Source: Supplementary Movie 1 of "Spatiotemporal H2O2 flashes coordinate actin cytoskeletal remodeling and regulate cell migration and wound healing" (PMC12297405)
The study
The authors put tagged DUOX2, an NADPH oxidase of mucosal epithelia, into human lung epithelial NCI-H661 cells, which lack their own NADPH oxidases, and study its location and activity in relation to the actin cytoskeleton and cell movement.

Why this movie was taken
It is part of the basic description of fluorescent DUOX2 in living cells. H661 cells expressing the partner protein DUOXA2 were transiently transfected with DUOX2 carrying the small fluorescent protein UnaG near its N-terminus, and imaged about 48 h later. No stimulus is mentioned. The single grey channel is UnaG-DUOX2 fluorescence; brighter means more signal. There is no separate marker for membrane, actin or organelles. Confocal, 60x oil objective, low laser power to limit bleaching, about 20 s per image. The movie shows a cell, then changes to a higher digital zoom; a clock printed in the zoomed view reads 24 min 54 s in the last frame. Scale bar 10 µm, drawn longer after the zoom.

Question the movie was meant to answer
Where in the cell is UnaG-DUOX2 found, and does its location change over time?

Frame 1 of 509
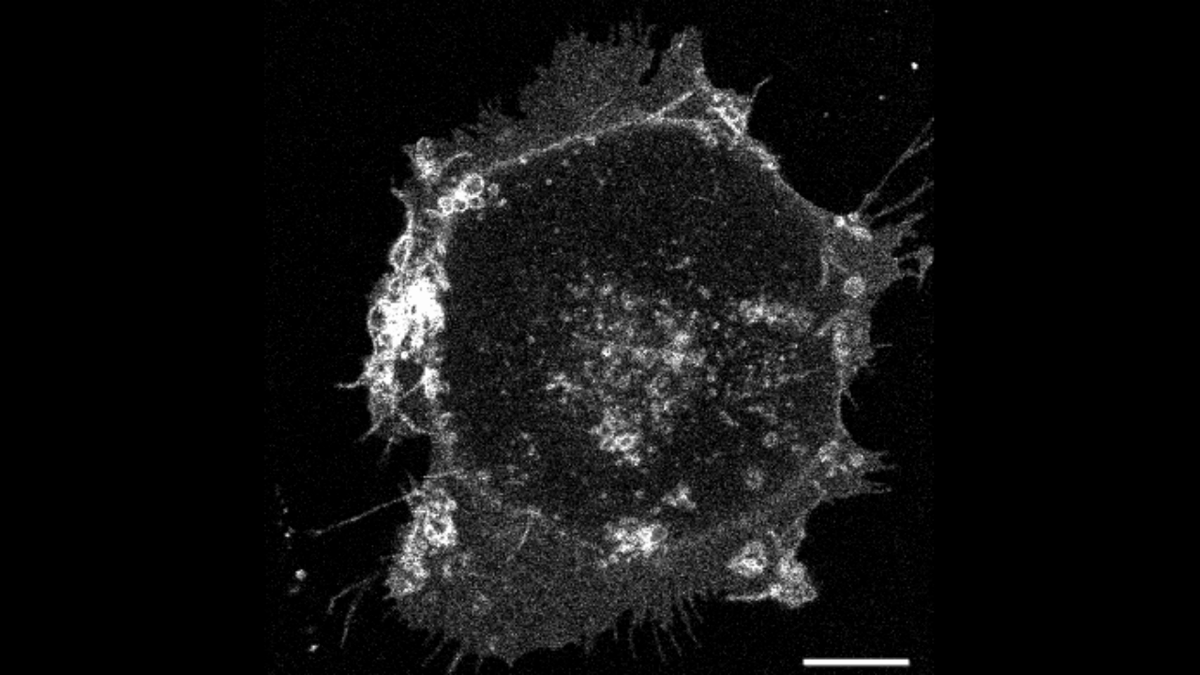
This spread lung epithelial cell is carrying DUOX2, a membrane-spanning NADPH oxidase that takes electrons from cytosolic NADPH and passes them to oxygen on the other side of the membrane, releasing H2O2 outside the cell or into a vesicle lumen. From other work, DUOX2 needs DUOXA2 to leave the ER and reach the surface, and calcium binding switches it on. UnaG reports where the protein is, not whether it is making H2O2. The movie asks whether DUOX2 stays put or moves with the cell's membranes.

Already, DUOX2 occupies both surface and internal membranes. It outlines thin filopodia or retraction fibres and fills the flat lamellae at opposite ends of the cell, so much of it has probably passed ER quality control. The lamellae look brighter than the dim cell body perhaps because upper and lower membranes share one optical section there. DUOX2 is strongest at one lateral margin, where folded membrane and rings 1–2 µm across crowd together; these are probably ruffles and macropinosomes, though folding alone could raise the signal. Smaller puncta and rings clustered in the cell's interior are probably secretory or endosomal carriers. One frame cannot show which way they travel.

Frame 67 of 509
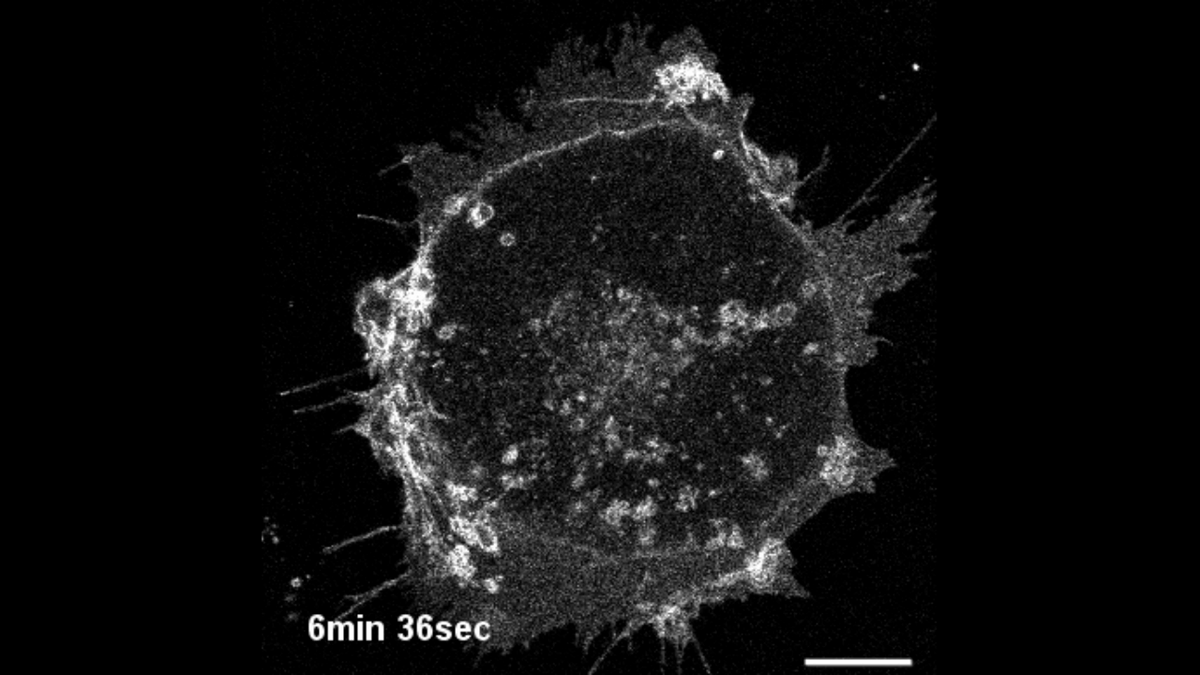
DUOX2 stays on surface and vesicle membranes, but it is redistributed within minutes as the cell keeps remodelling its edge. The cell bridges the notch beside its brightest margin with a new bright-rimmed sheet by about 4½ min, then gathers it into parallel folds by 6½ min. At a lamella corner, an arched rim appears at about 3 min and collapses into a dense, ring-filled cluster. This supports the earlier ruffle reading: actin probably pushes out sheets that fold back, carrying DUOX2 with them. Meanwhile the original bright cluster thins out; it may have unfolded, been internalised or left the focal plane, but bleaching alone cannot explain it while new bright sites form.

Larger vesicles become more evident inside the cell near the remodelled margin, and one can be followed. Between about 3 and 4 min a ring of roughly 1.5 µm separates from the inner side of the ring cluster at the adjoining corner, then stands alone 3–4 µm from it inside the cell body. This fits macropinocytic uptake of surface DUOX2, although that cluster already lay at the body border at the start, so closure from the surface was not seen. The finer central puncta persist, so secretory supply remains possible too.

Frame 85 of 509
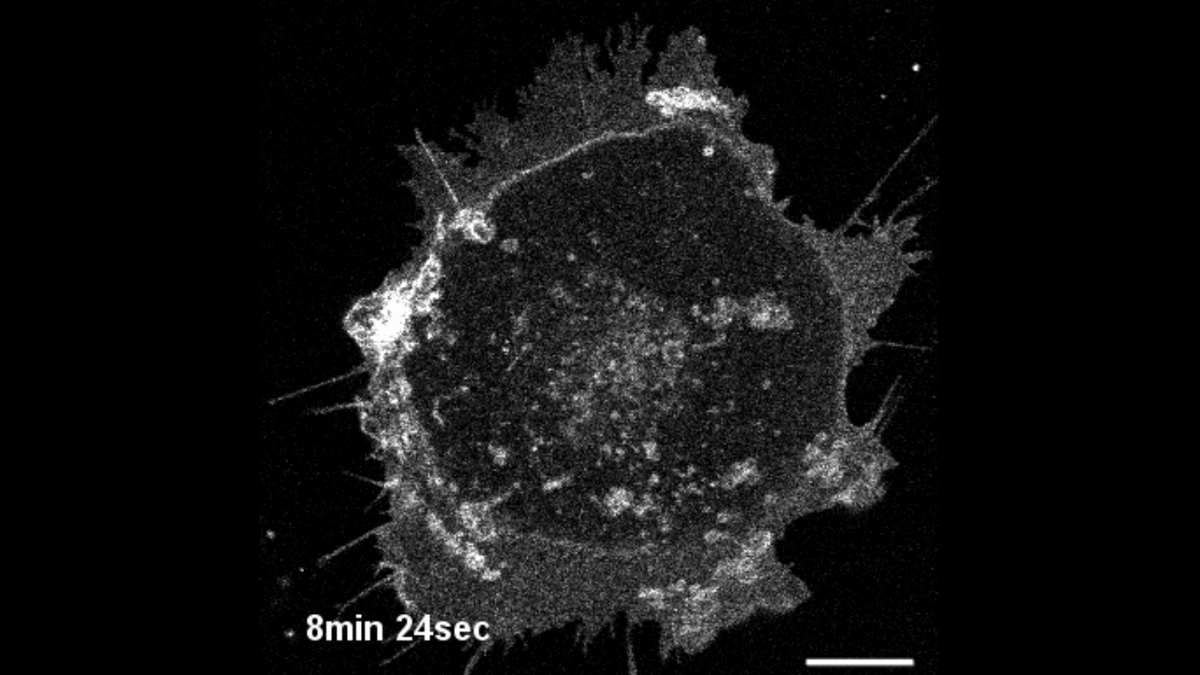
The cell keeps cycling DUOX2 through surface folds, and its internal DUOX2 membranes now form tubules as well as rings. At the upper lamella corner, the ring-filled cluster tightens into a band and shifts toward the cell body while a thin lamella remains ahead of it, as expected if actin flow carries ruffles rearward. Beside it, a bright-rimmed arch swells at about 7 min and flattens into dim sheet by 8½. On the opposite flank, the lamella spreads outward late. The parallel lateral folds loosen while the patch above them condenses, so brightness probably follows membrane packing more than DUOX2 supply.

From the ring cluster at the base of those folds, a thin DUOX2 tubule builds up from 6 min 54 s, is continuous at 7 min 12 s, and by 7 min 30 s has given way to separate puncta along the same path; another short strand leaves the same place by 8 min 24 s. This suggests repeated tubulation and fission at one site. Short tubules also appear elsewhere, and one hooked tubule lasts through several images. These are probably endosomal sorting or recycling carriers, though secretory ones are possible. A peripheral ring shrinks to a dot, consistent with a macropinosome losing fluid or a focus change, but neighbouring rings barely move inward.

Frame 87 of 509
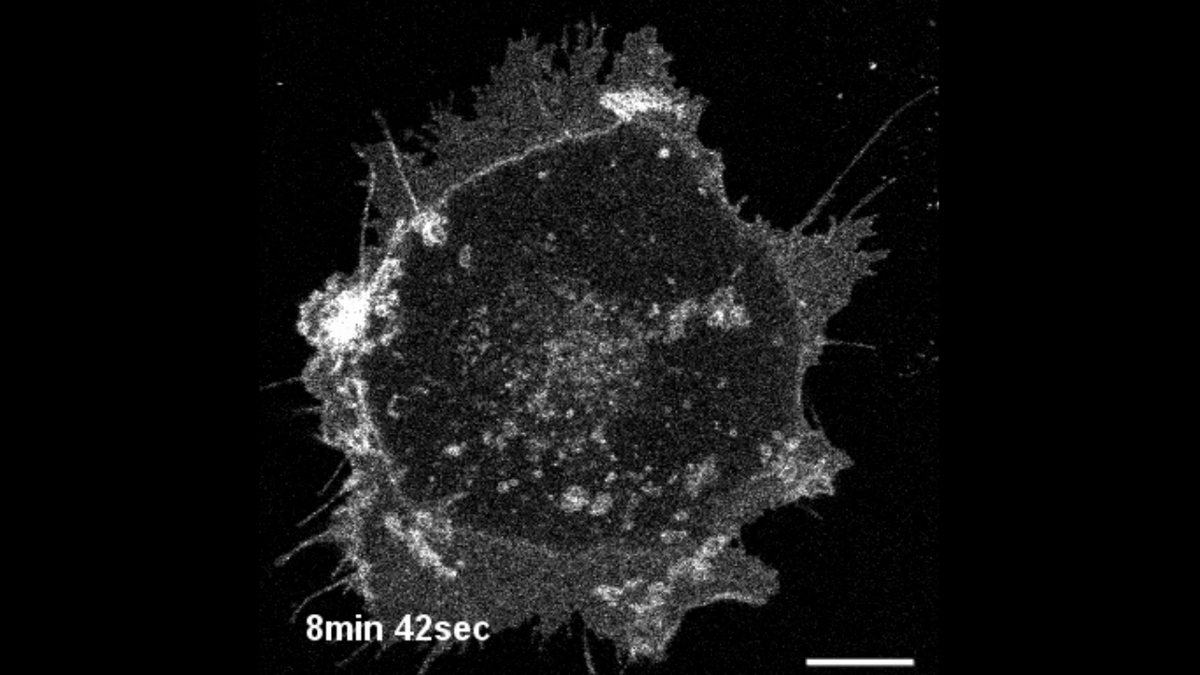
Within 18 s the cell pushes out its DUOX2-rich lateral margin while its body stays put; the whole field, debris included, shifts together, so this is not migration. The brightest fold cluster changes from an angular fold into a rounded, scalloped mass ringed with loops. Just below it, a new sheet bulges about 2 µm beyond the old edge, leaving a bright line at its base. That speed, roughly 0.1 µm/s, fits actin-driven ruffling; it is too fast to need new DUOX2 synthesis, so existing membrane is probably being spread and folded.

At the upper corner, the bright band now touches the border of the cell body, supporting rearward movement. The lower lamella lengthens one lobe but withdraws beside it, leaving a bright rim there.

Inside, the hooked tubule persists, so not every tubule is short-lived. A straight tubule is replaced by two small rings, perhaps by fission, though refocusing or replacement could do this too.

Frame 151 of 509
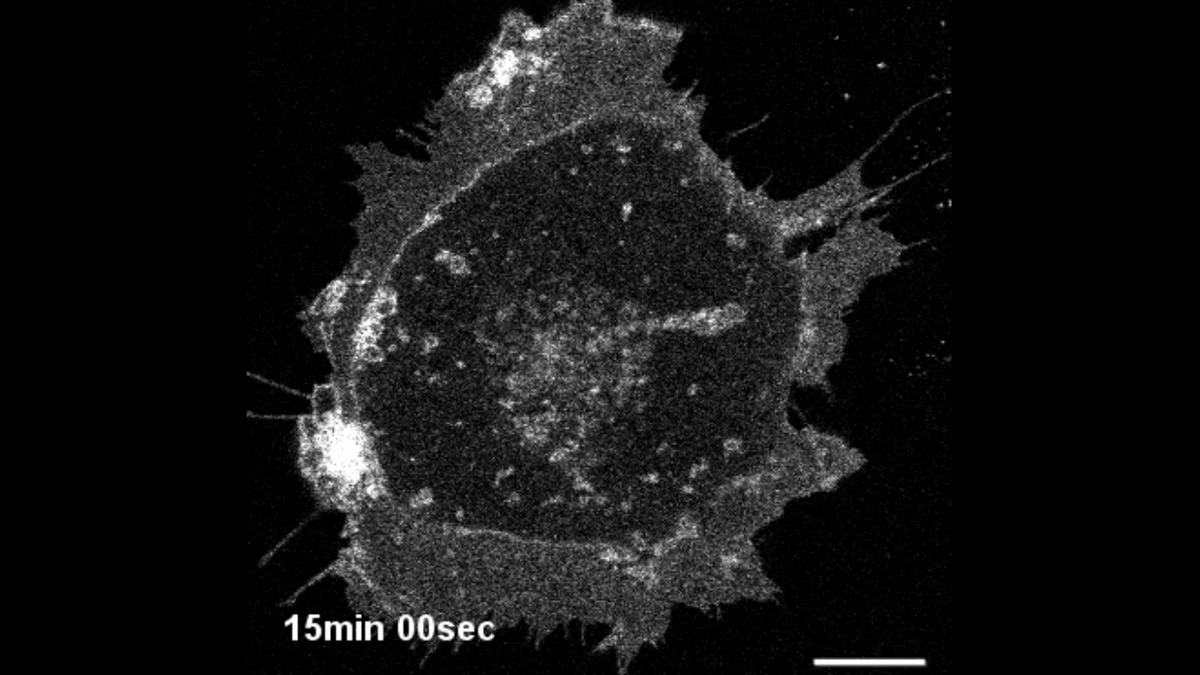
The cell keeps DUOX2 at its surface, passes the brightest accumulation from one stretch of margin to another through a recurring ruffle cycle, and carries some folded membrane across the cell-body border. The original lateral cluster sits inside a new thin sheet by 11 min 42 s, opens into a honeycomb of roughly 1 µm rings by about 13 min, and is a narrow row along the cell-body border by 15 min. Its neighbour does the reverse: a thin-rimmed sheet fills with rings by 12 min 54 s, then packs into a dense mass. The upper lamella raises a bright edge at about 13 min that becomes rings within a minute.

The older upper band shows where such folds can end up. It drifts rearward at about 0.01 µm/s, straddles the border at about 11 min, and by 12 min 54 s lies inside a continuous border line; by 14 min 24 s its remnant is 2–3 µm inside. A chain of rings at the adjoining corner also parts from the border by 11 min 42 s. This order strengthens the macropinocytosis reading, since folds probably seal around fluid and carry surface DUOX2 inward, though sealing itself is not visible. In macrophages, most macropinosomes form where neighbouring ruffles collide (PMC8355319).

Deeper inside, separate vesicles beside the central puncta become aligned into a persistent bar, perhaps gathered along microtubules or squeezed into a cytoplasmic cleft.

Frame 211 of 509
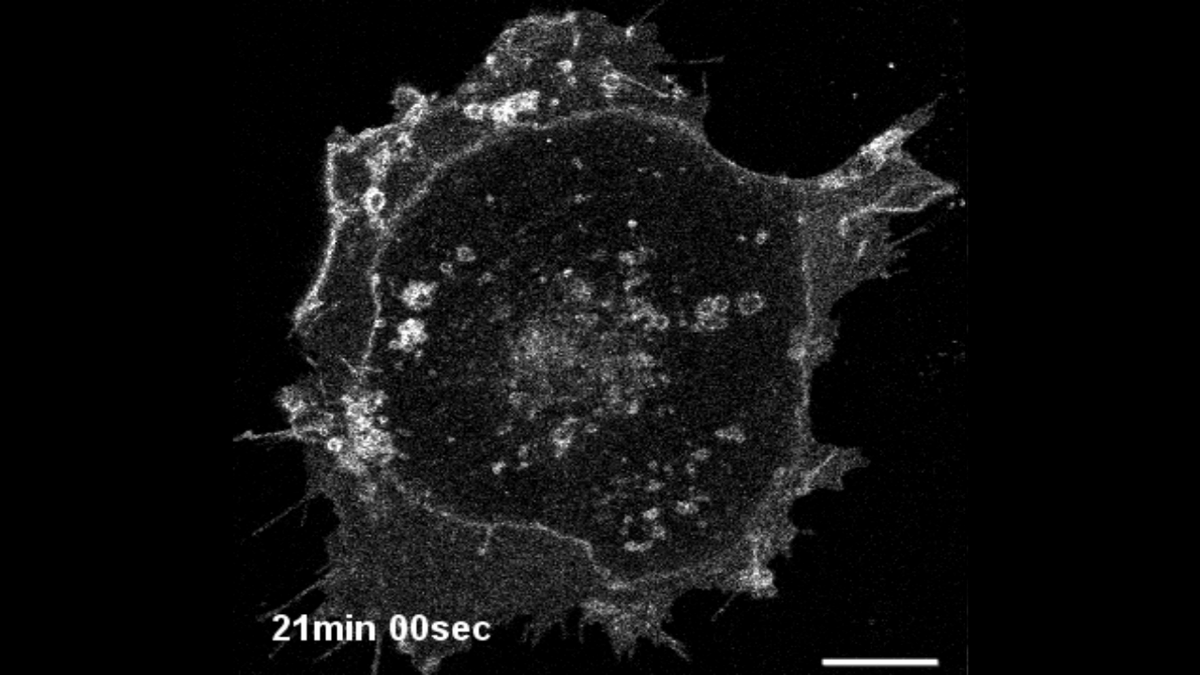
The cell again moves DUOX2 collected in edge folds inward. The ring row hugging the cell-body border at 15 min sends a short branch inward by about 17 min, rounds into a cluster, separates from the border between about 18 and 20 min, and forms two groups roughly 3 µm inside by 21 min. The border there barely moves. The drift is slow, about 2 µm in 6 min or near 0.006 µm/s, which suits passive carriage with cortical actin better than sustained motor runs, though sealing is still inferred. At the lower flank, vesicles also end up inside, but partly because the cell-body border advances past them.

The upper lateral lamella restarts the cycle: its plain sheet gains a bright rim by 16 min 12 s, crumples from 16 min 48 s into ring-filled masses that last until about 20 min, then raises a new rim. Across the cell, the lamella withdraws into a smooth concave arc, probably under cortical tension.

The "bar" resolves into a chain of rings, and gaps then open between them. Its outermost ring stays near 2 µm across throughout, so nothing here points to fusion, while the gaps make a continuous cytoplasmic cleft less likely.

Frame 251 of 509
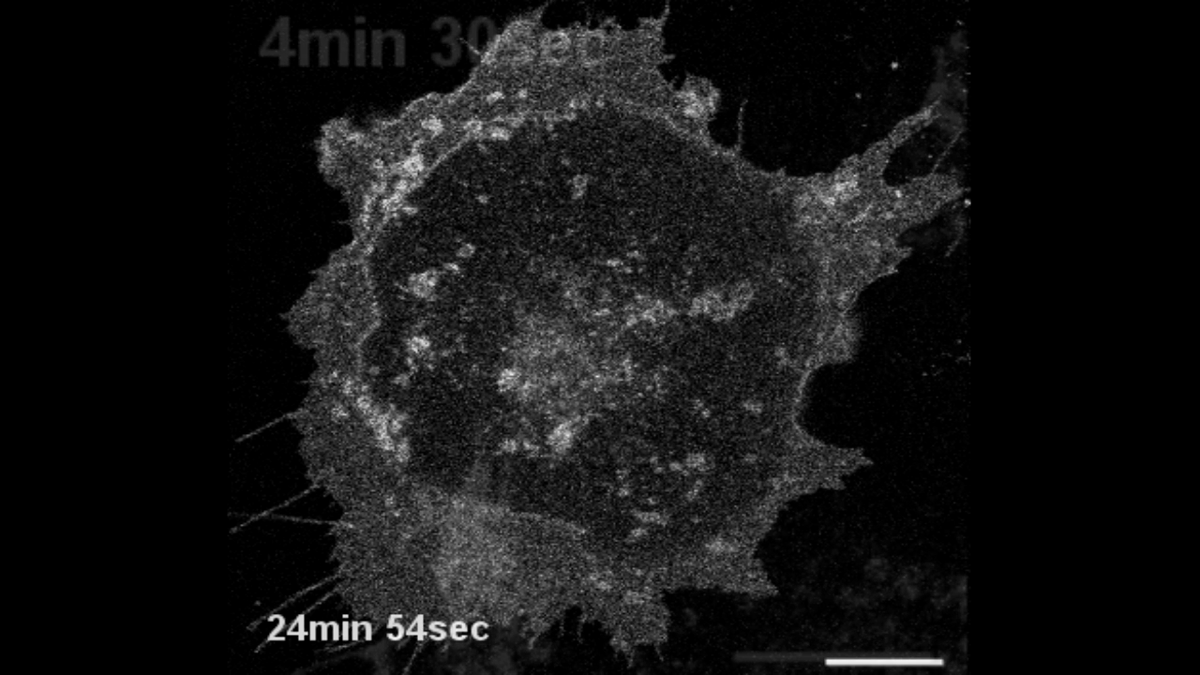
The cell winds down its bright ruffles while DUOX2 remains on its surface and inside. In the upper lateral lamella, the bright rim crumples into a ring-filled mass by about 22 min. Those rings then gather toward the cell-body border, leaving flat, spiky-edged lamella outside them. The lower lateral mass likewise thins to a row near the border by 24 min. This supports rearward transport of folded membrane; fewer bright rims form afterward, perhaps because local actin assembly has eased. DUOX2 stays on the flat sheets, so losing a ruffle does not mean losing surface DUOX2.

Inside, the two internalised groups stay roughly 3 µm from the border. They have probably left the actin flow without engaging sustained motor transport.

The separated vesicles realign into a bar by 23 min, which makes a shared track or a cleft plausible again. The last frame blends into another clip, so its new bright patch over the lower lamella and some of the central haze are not evidence of DUOX2 movement.

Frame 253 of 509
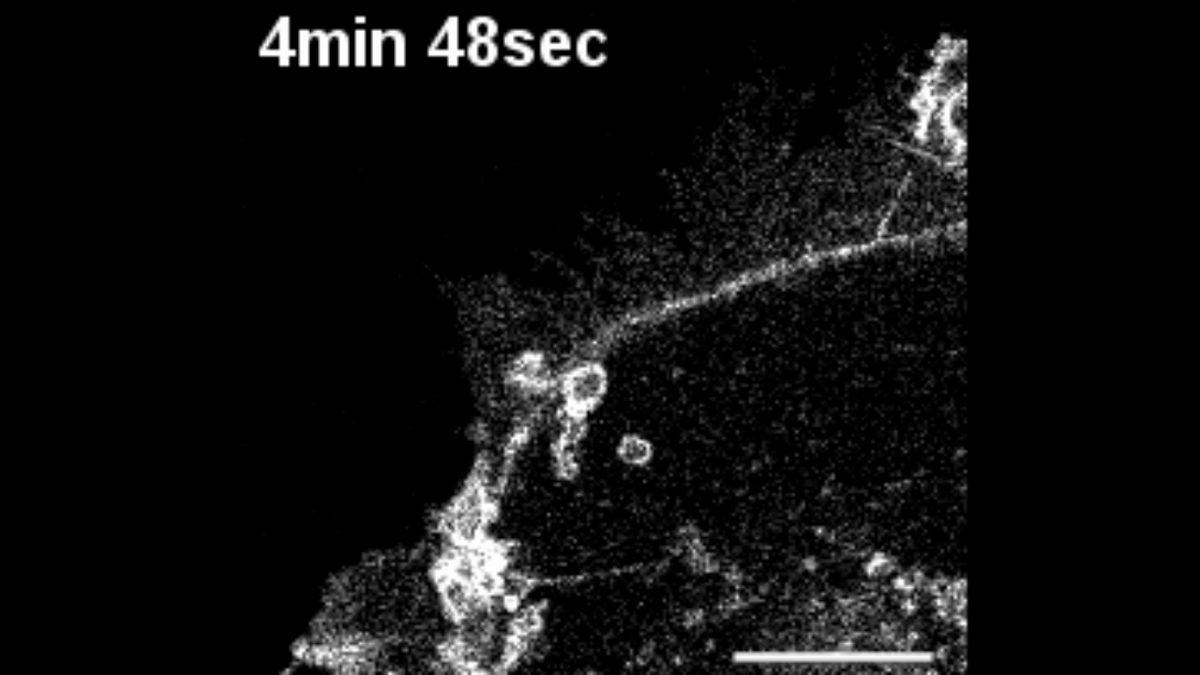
The view returns to an earlier time in the same cell at higher zoom: the clock reads 4 min 48 s, and its rings, border and lateral folds match the wide view at that time. What follows is therefore a closer look at known events, not what the cell did after 24 min 54 s. The closer view shows where DUOX2 sits. It lines an intracellular ring about 1.6 µm across, with a dim lumen, lying about 3 µm from the nearest fold; this is the ring that left the corner cluster between 3 and 4 min. That makes it a better candidate for a sealed macropinosome than the crowded rings before, though a link outside the optical section is possible. From other work, DUOX2 on such a membrane would release H2O2 into the lumen.

A larger ring near the border carries a beaded tail, probably a sorting tubule or a chain of small vesicles. A thin DUOX2 strand runs about 7–8 µm inward from the brightest folds, as a tubule or a surface crease would. DUOX2 also traces the cell-body border as a continuous line, probably because steep membrane is seen edge-on there.

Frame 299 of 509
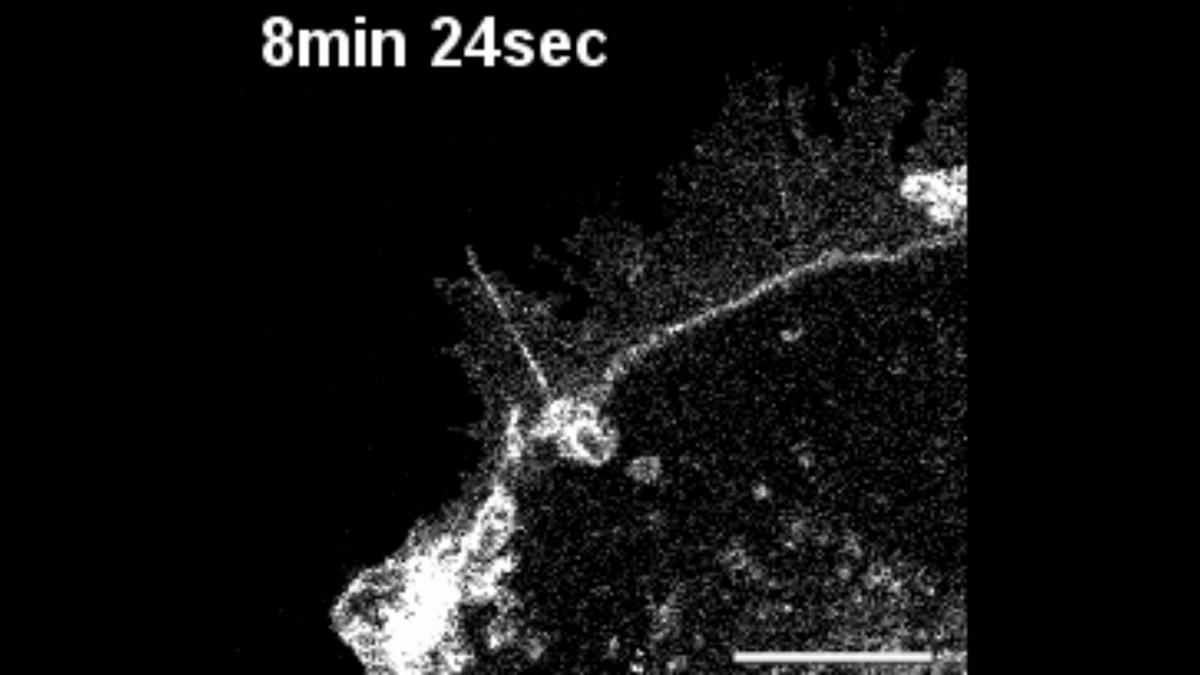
The cell keeps carrying folded, DUOX2-rich membrane rearward while its flat lamella stays spread. The upper cluster compacts and travels about 4.5 µm to the cell-body border by 8 min 24 s. That pace, roughly 0.02 µm/s, fits actin retrograde flow. At the lateral corner, a curved ruffle rises by 5 min 24 s, straightens and is gone by 6 min 36 s. Below it, arched sheets form, fold and pack into a large dense mass.

The isolated DUOX2 ring stays inside, flattening and then rounding again, and moves only about 1 µm. This strengthens the sealed-macropinosome reading; its dim, filled appearance at the end could mean shrinkage or a focus change. The border ring follows it inward by about 2.5 µm, partly with the retreating border. Its tail collapses by 6 min, leaving small rings alongside, so scission, retraction and fusion all remain possible.

The long inward strand vanishes within 36 s. Other threads project beyond the edge, so those are probably filopodia or retraction fibres, not endosomal tubules.

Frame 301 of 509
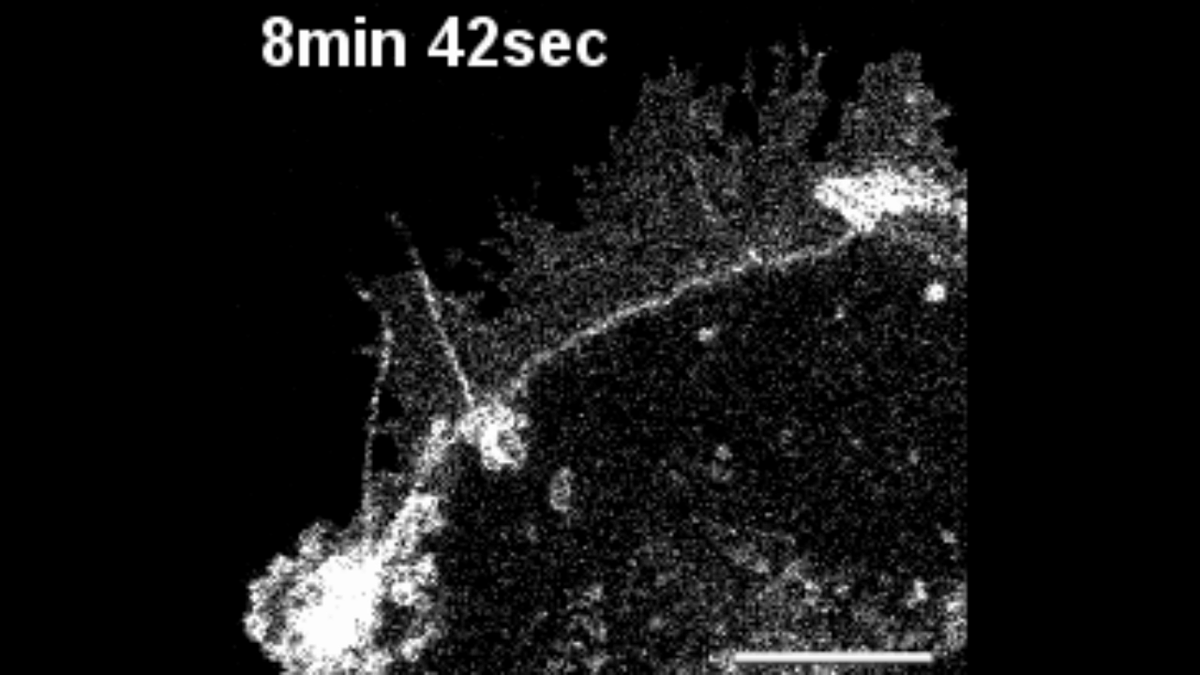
The cell breaks its largest lateral fold into a rounded, scalloped mass within 18 s, while its body stays put; the roughly 4 µm sideways jump is a field shift shared by every structure, not migration. The arched sheet outside the fold's core becomes a rim of rings and lobes about 1 µm across. Such speed again points to existing DUOX2-bearing membrane crumpling, probably as cups, some of which may seal as macropinosomes.

Between this mass and the lamella corner, a beaded DUOX2 strand about 10 µm long now spans the concave edge, with gaps in the sheet behind it. Growth from one tip would need about 0.5 µm/s, unusually fast for a filopodium, so an existing fibre or sheet edge probably tightened or came into focus.

The isolated ring shows a lumen again and is elongated, about 1 by 2 µm. It probably had tilted or left focus at 8 min 24 s, which weakens the shrinkage explanation.

